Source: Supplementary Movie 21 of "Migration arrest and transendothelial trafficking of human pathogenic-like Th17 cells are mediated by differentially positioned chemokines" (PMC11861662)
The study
The authors sort subgroups of human CD4+ T cells from the blood of healthy donors by their surface chemokine receptors CCR6 and CCR2, perfuse them through flow chambers over cytokine-activated human endothelial cell monolayers, and test how individual chemokine receptors affect the T cells' behaviour there.

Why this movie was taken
It is the drug-treated example in a test of the receptor CXCR3; a separate movie shows the control. The T cells are the CCR6-negative, CCR2-negative subgroup, pre-incubated with the CXCR3 antagonist AMG 487 (10 µM), which stays in the medium. The monolayer is human umbilical vein endothelial cells (HUVECs) treated with TNF-α plus IFN-γ. Single panel, transmitted-light DIC in grey, 20× objective, no fluorescent marker. By the methods, shear stress is 0.75 dyne/cm² for 4 min, then 3 dyne/cm² for 16 min. The printed clock runs from 0 to about 20 min 7 s; 99 frames, so about 12 s apart if evenly spaced. Scale bar 50 µm.

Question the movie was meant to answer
How do these T cells behave on the activated endothelial monolayer under flow when CXCR3 is blocked?

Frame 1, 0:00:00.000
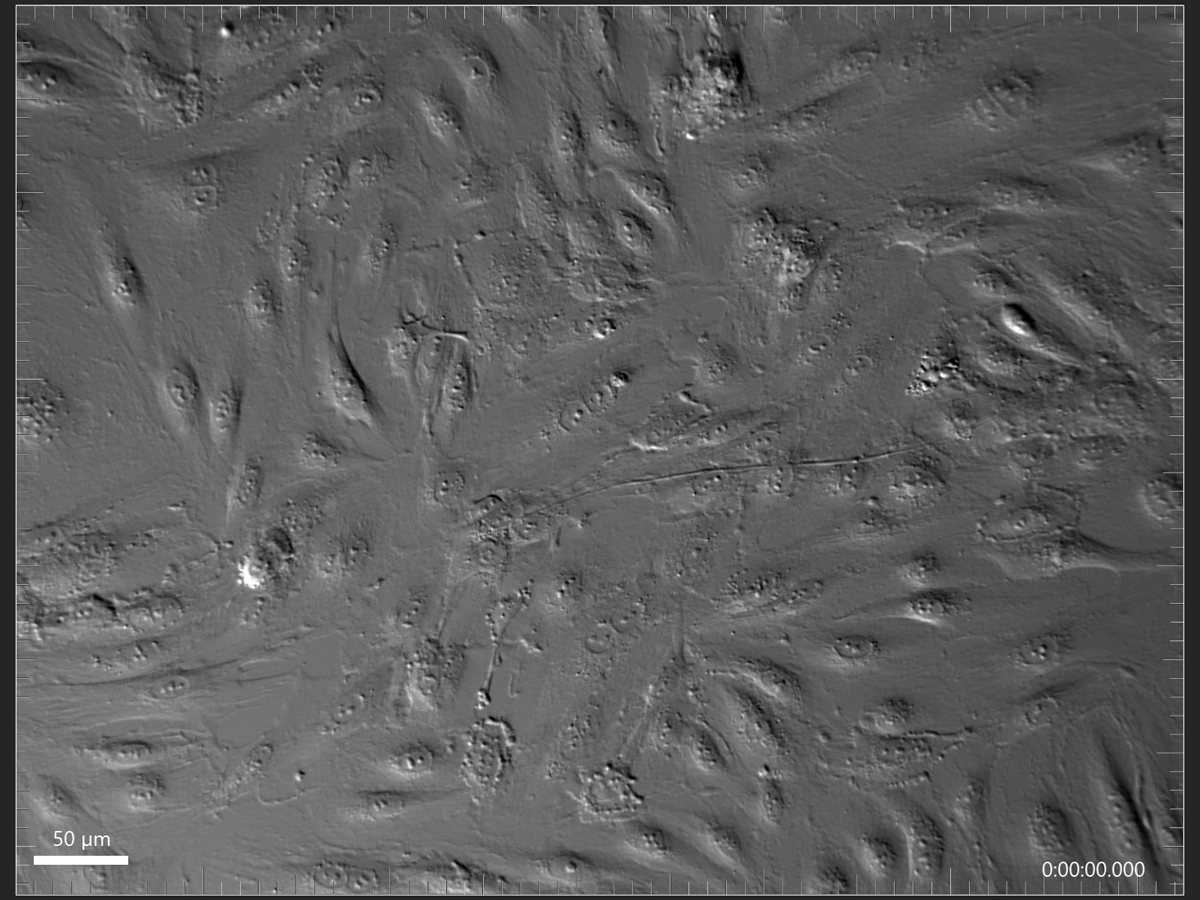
The cytokine-activated endothelium is still essentially bare, waiting for T cells to arrive. HUVECs form a largely continuous, flat monolayer: many are elongated, their oval nuclei with nucleoli are ringed by granular cytoplasm, and some borders show as thin ridges. A few cells are heavily granular or vacuolated, probably stressed by culture or cytokines. I see no clear population of round, refractile lymphocytes; a few small bright bodies could be debris or isolated early arrivals.

From other work, TNF-α induces E-selectin, VCAM-1 and ICAM-1, and together with IFN-γ strongly induces the CXCR3 ligands CXCL9, CXCL10 and CXCL11. Flowing T cells tether and roll on selectins and VCAM-1. Surface-bound chemokines then signal through Gαi-coupled receptors to activate the integrins LFA-1 and VLA-4, so the cells arrest, flatten, crawl and may squeeze beneath the endothelium. None of these molecules is labelled here.

AMG 487 should remove the CXCR3 input while leaving adhesion molecules and other chemokine receptors available. The low-shear period lets T cells accumulate; the later fourfold rise in shear tests how firmly they hold. What matters is which step falters: capture, arrest, crawling or transmigration. Judging the drug's effect will require the control movie.

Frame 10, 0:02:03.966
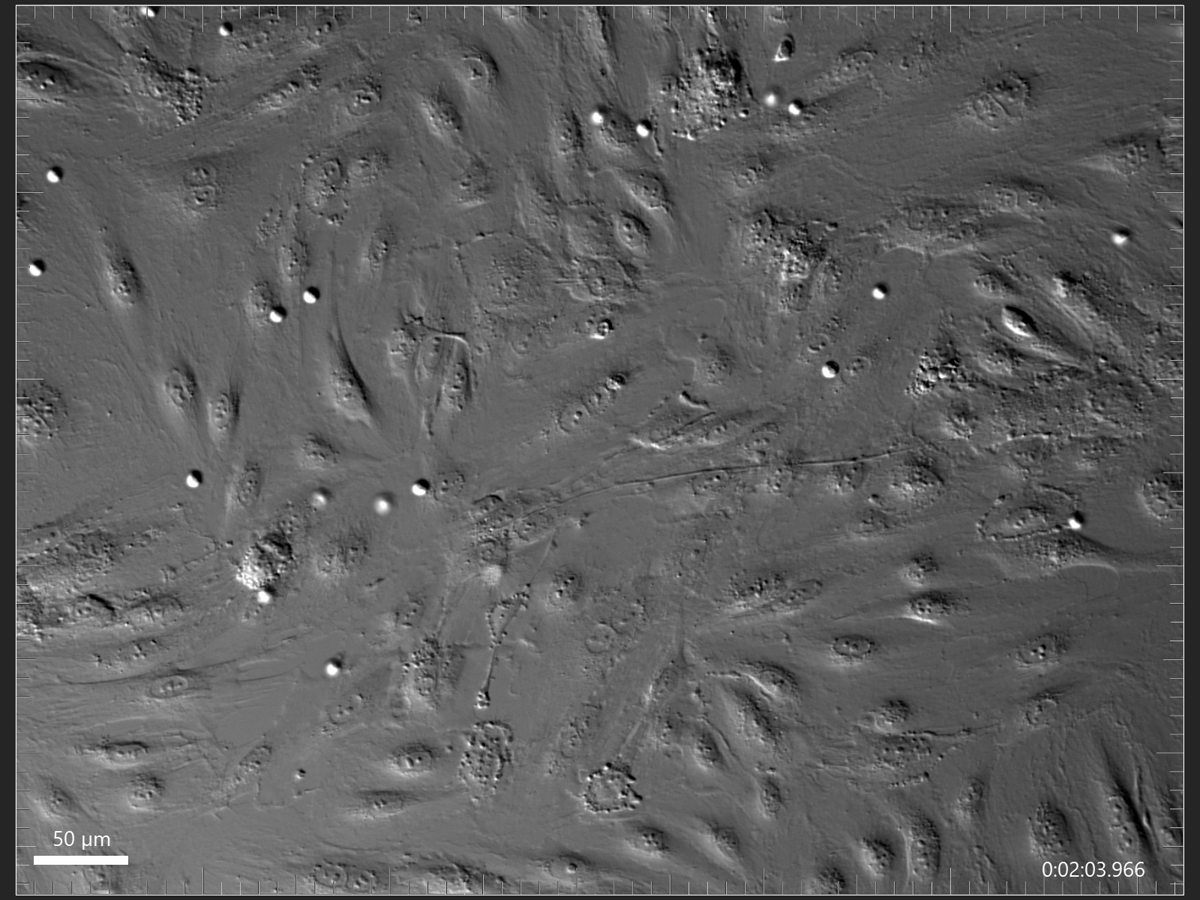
The perfused T cells have reached the endothelium, and most are still passing over it or contacting it only briefly. By two minutes about eighteen round, refractile cells are over the monolayer, but nearly all are new. Arrivals come in bursts: a handful at 41 s, almost none at 1:50, then this wave. A few blurred cells are probably still above the surface. The sharp ones may be tethering or rolling on E-selectin or VCAM-1, but with about 14 s between frames I can't separate rolling from free transit.

Firm arrest is not abolished. One T cell lodges beside the top granular endothelial cell at about 55 s, stays put, and by now has lost its round refractile shape. A second stops on the right-hand endothelial cluster by 1:09, holds its place, and has begun to flatten by about 1:36. Such spreading is what integrin activation would produce, so other chemokine receptors or incomplete blockade could be supplying the signal. Neither cell is clearly beneath the endothelium.

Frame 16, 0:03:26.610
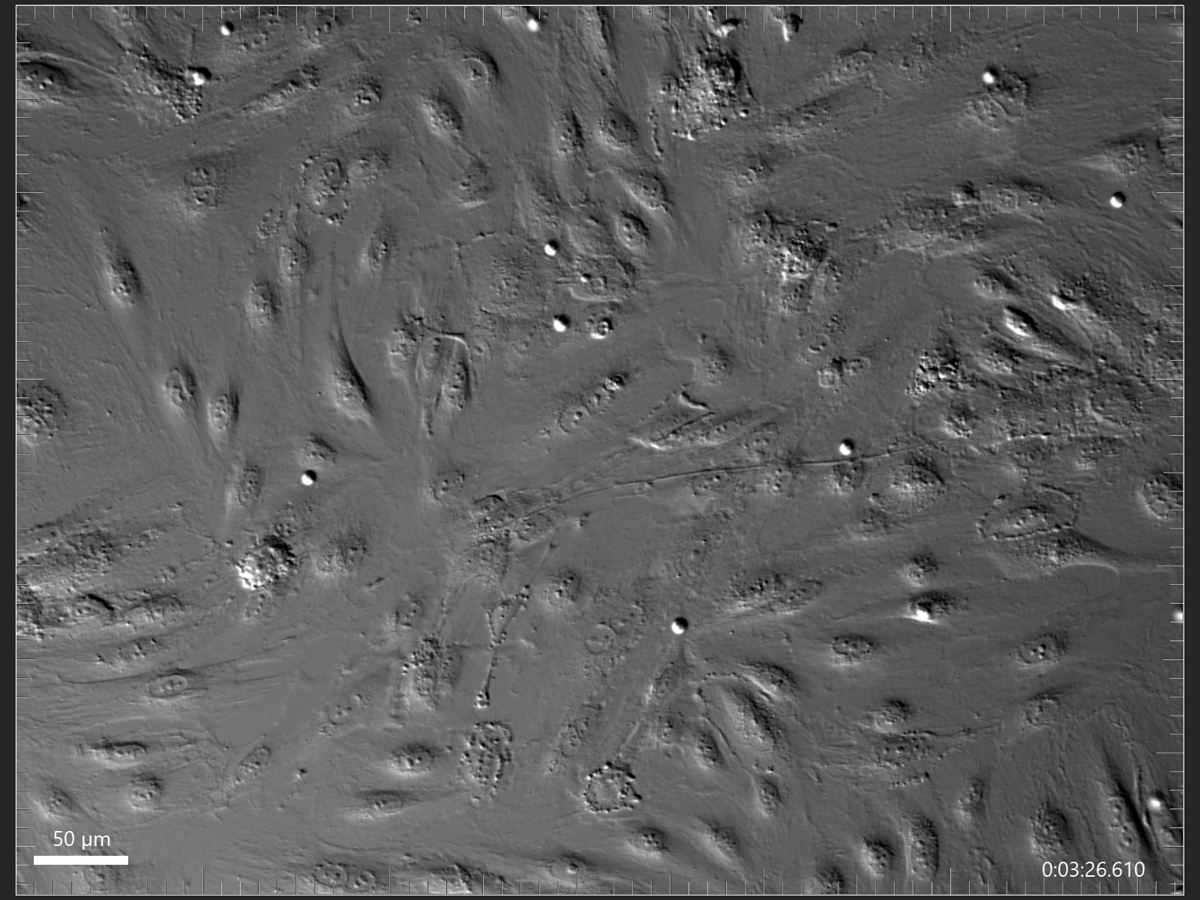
Despite CXCR3 blockade, a minority of T cells are completing the step from capture to spreading, and two now appear to crawl. A T cell that was among the round arrivals at 2:03 held its place in the right-central monolayer and had flattened to a low, irregular outline by about 2:45. Another stopped nearer the upper right around 2:45, stayed round at 2:59, then lost its refractility by 3:12. So in these two, spreading takes about 15–40 s after arrest. Two further cells lodged near the upper-left and top granular endothelial cells at about 2:59–3:12 and remain.

The first cell to arrest has moved roughly 15 µm away from its granular neighbour, about 10 µm/min, a plausible T-cell crawling speed. The second creeps about 9 µm along an endothelial border, near 6 µm/min. Most other round cells come and go between frames.

The spread cells probably receive integrin-activating signals through other receptors or residual CXCR3 activity. Low contrast fits flattening on top as well as early transmigration, so I wouldn't call any cell subendothelial yet. All this is still at low shear.

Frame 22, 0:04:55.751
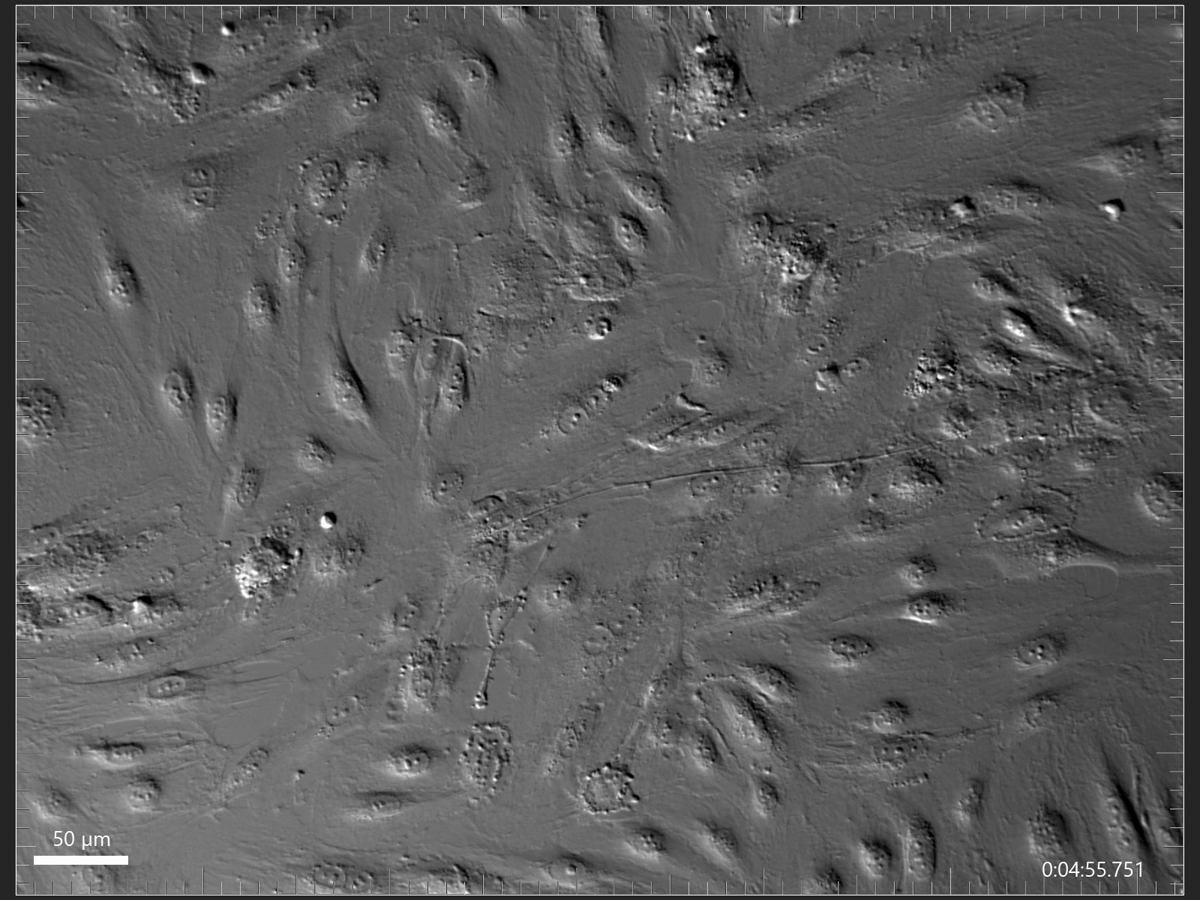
The higher shear has now separated firmly adherent T cells from the rest. At 3:54 about a dozen round cells still lay over the endothelium; by 4:10, just after the scheduled step to 3 dyne/cm², only a few remained, along with faint streaks that are probably cells in fast transit. Most of those round cells had already been replacing one another from frame to frame, so the step mainly clears passing or briefly tethered cells. One that may have lingered about 14 s by an endothelial nucleus could be a true detachment. All seven T cells already arrested by 3:40 hold through the step. Few or no new cells settle afterwards, either because capture is harder at this shear or because the T-cell supply has ended.

The survivors show graded adhesion. Near the upper right edge, a T cell arrested by 3:26 stayed round until about 3:54, then became angular. Another, at the left granular cells, flattened after lodging by 3:54. A third, which appeared at about 4:10, has held for 45 s but remains round, perhaps arrested without the signal to spread.

Integrin-mediated adhesion therefore probably persists in a minority despite AMG 487. The first cell to arrest keeps crawling and is passing out of view at the upper margin; I see no clear transmigration.

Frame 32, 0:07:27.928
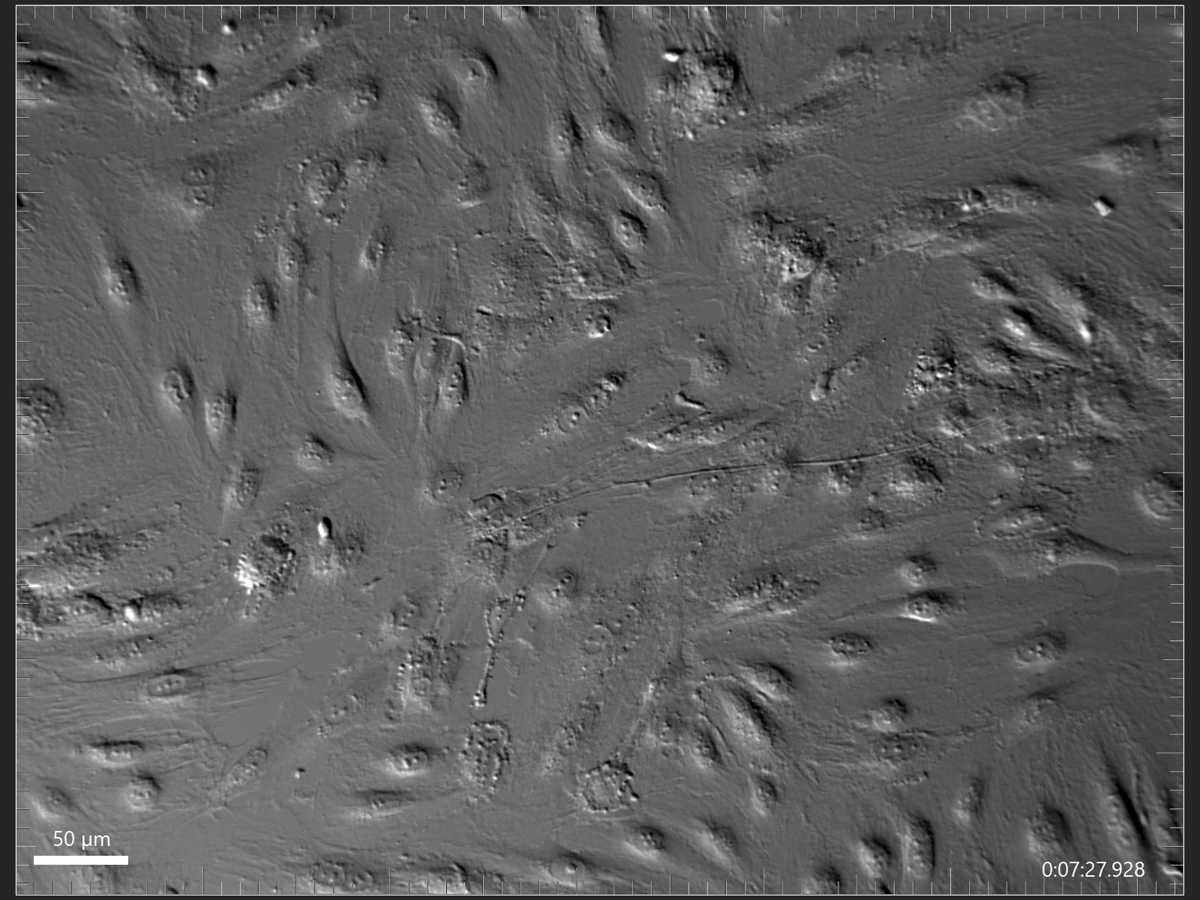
The arrested T cells have now shifted from holding on to crawling, so CXCR3 blockade has not stopped this minority from polarising under the higher shear. The cell that stayed round after about 4:10, near the left granular endothelial cell, held its place and then elongated by 6:11. My suggestion that it lacked a spreading signal was premature: it polarised late, within about two minutes of arrest.

Other T cells creep over the endothelium. One moves about 11 µm along an endothelial border in the right-hand cluster, roughly 4–5 µm/min; another shifts around the granular cell at the top. The angular cell near the upper right edge moves only a few micrometres and stays refractile, so it is probably still on the apical surface.

I see no clear loss of these cells and no new wave of arrivals. A T cell beside the long upper-right endothelial cell dims between 6:57 and 7:27, which could be flattening or early transmigration.

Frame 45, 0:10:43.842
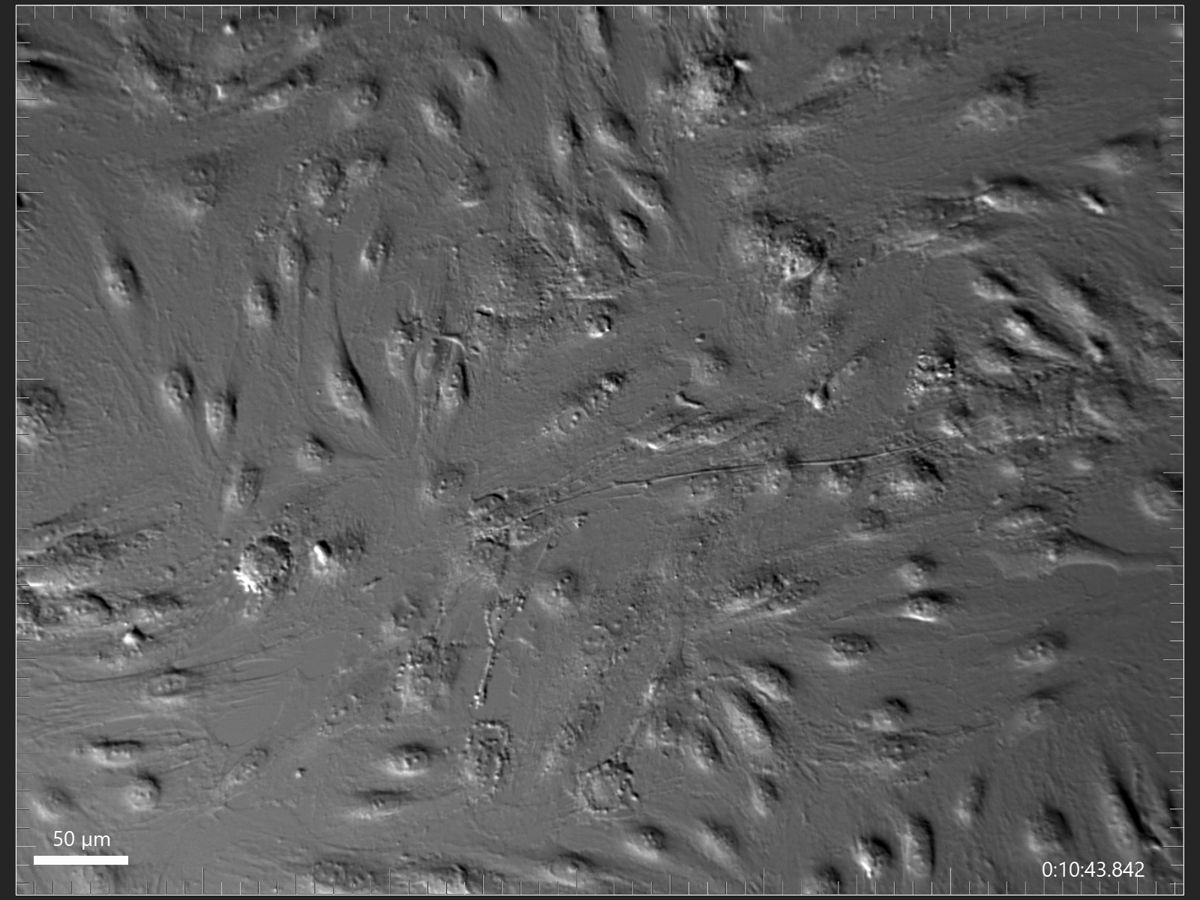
The T cells that resisted the higher shear are still remodelling and crawling, so holding on and moving continue under CXCR3 blockade. Near the left granular endothelial cells, two T cells each travel about 13 µm in 3.3 minutes, roughly 4 µm/min, and the one that had elongated becomes more compact. This suggests cycles of protrusion and retraction, probably driven by actin with integrin turnover. In the right-central monolayer, a T cell creeps at about 2 µm/min and a narrow strand, absent before it arrived, stretches behind it: probably its trailing uropod, or a fold of endothelium it drags.

The angular T cell near the upper right edge spreads into a low crescent, and the right-hand-cluster cell dims while shifting along its border. Focus softens across the field at the same time, so their lost contrast is not good evidence of transmigration. The T cell at the long upper-right endothelial cell instead becomes distinct and elongated by 9:13, so its earlier dimming was probably reversible.

At the top granular cell, a T cell vanishes from one flank and an elongated one appears about 39 µm away in a single interval (8:43–8:58). That is far too fast for crawling, so slipping and re-arrest, or replacement, is likelier. Two T cells also crawl in at the lower right, so motility now brings cells into view.

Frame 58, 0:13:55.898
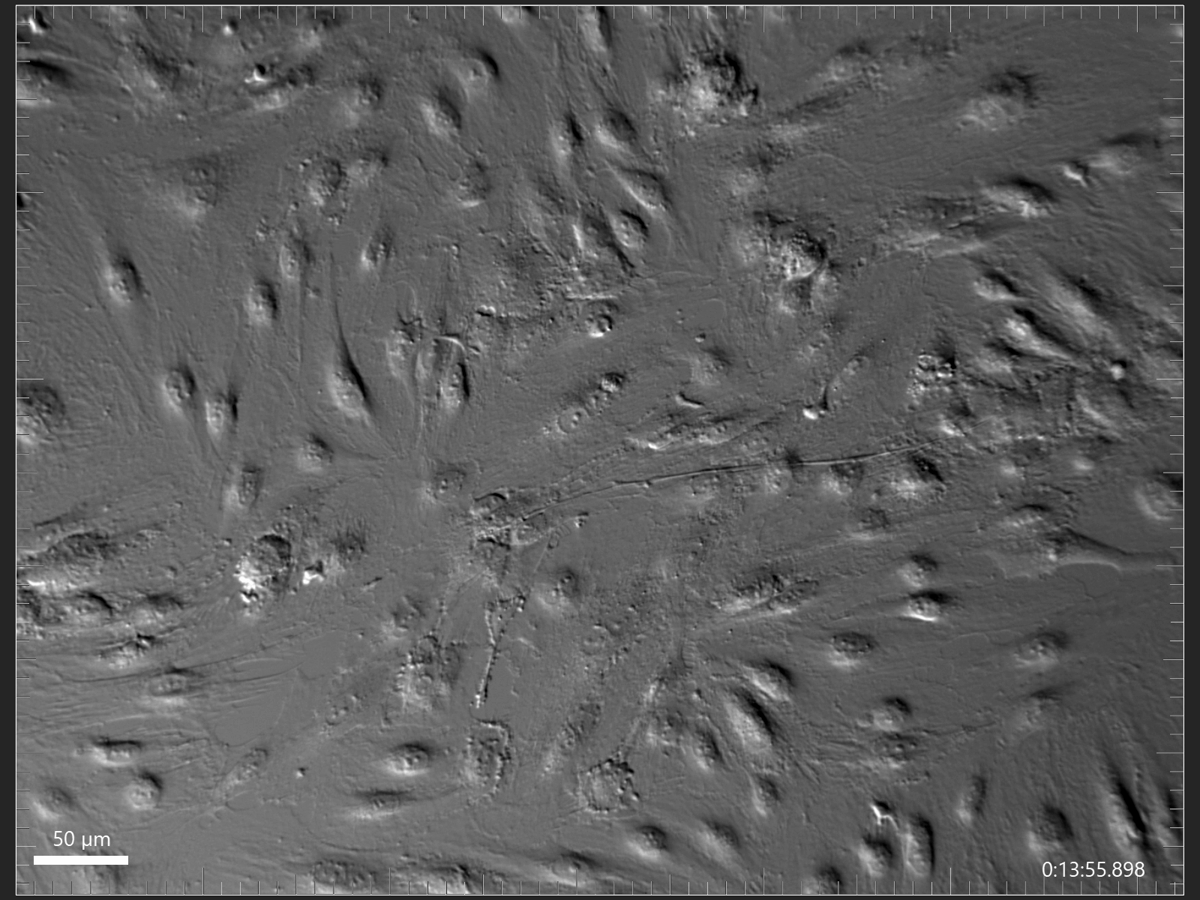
Still under CXCR3 blockade, the attached T cells keep crawling and changing shape, and a few may be starting to cross the endothelium. Near the left granular cells, one T cell loses its bright, compact body between about 11:44 and 12:57, leaving only a low-contrast, irregular outline; its neighbour goes from compact to ragged by 13:26. The cell at the top granular endothelial cell dims only in the last half minute. A T cell that crawled in at the lower right becomes hard to separate from the elongated endothelial cell there, until a bright ridge shows over that cell's nucleus at 13:56. Diapedesis would do this, but so would apical flattening.

The right-hand cluster shows why I hesitate: its T cell rounds up brightly again by 12:13, more than any refocusing explains, and lies about 15 µm from its 10:43 position by 13:56. The upper-right-edge cell extends several pointed protrusions and travels about 19 µm, near 6 µm/min. At the upper left, a T cell leaves its granular neighbour and covers about 20 µm. Another near the lower right edge becomes branched and moves away from its endothelial neighbour. In other work, crawling T cells also push micron-scale actin protrusions into the endothelium to find a crossing site (PMC4657048). The projections here may be part of such a search, supported by signals other than CXCR3 or by residual CXCR3 activity.

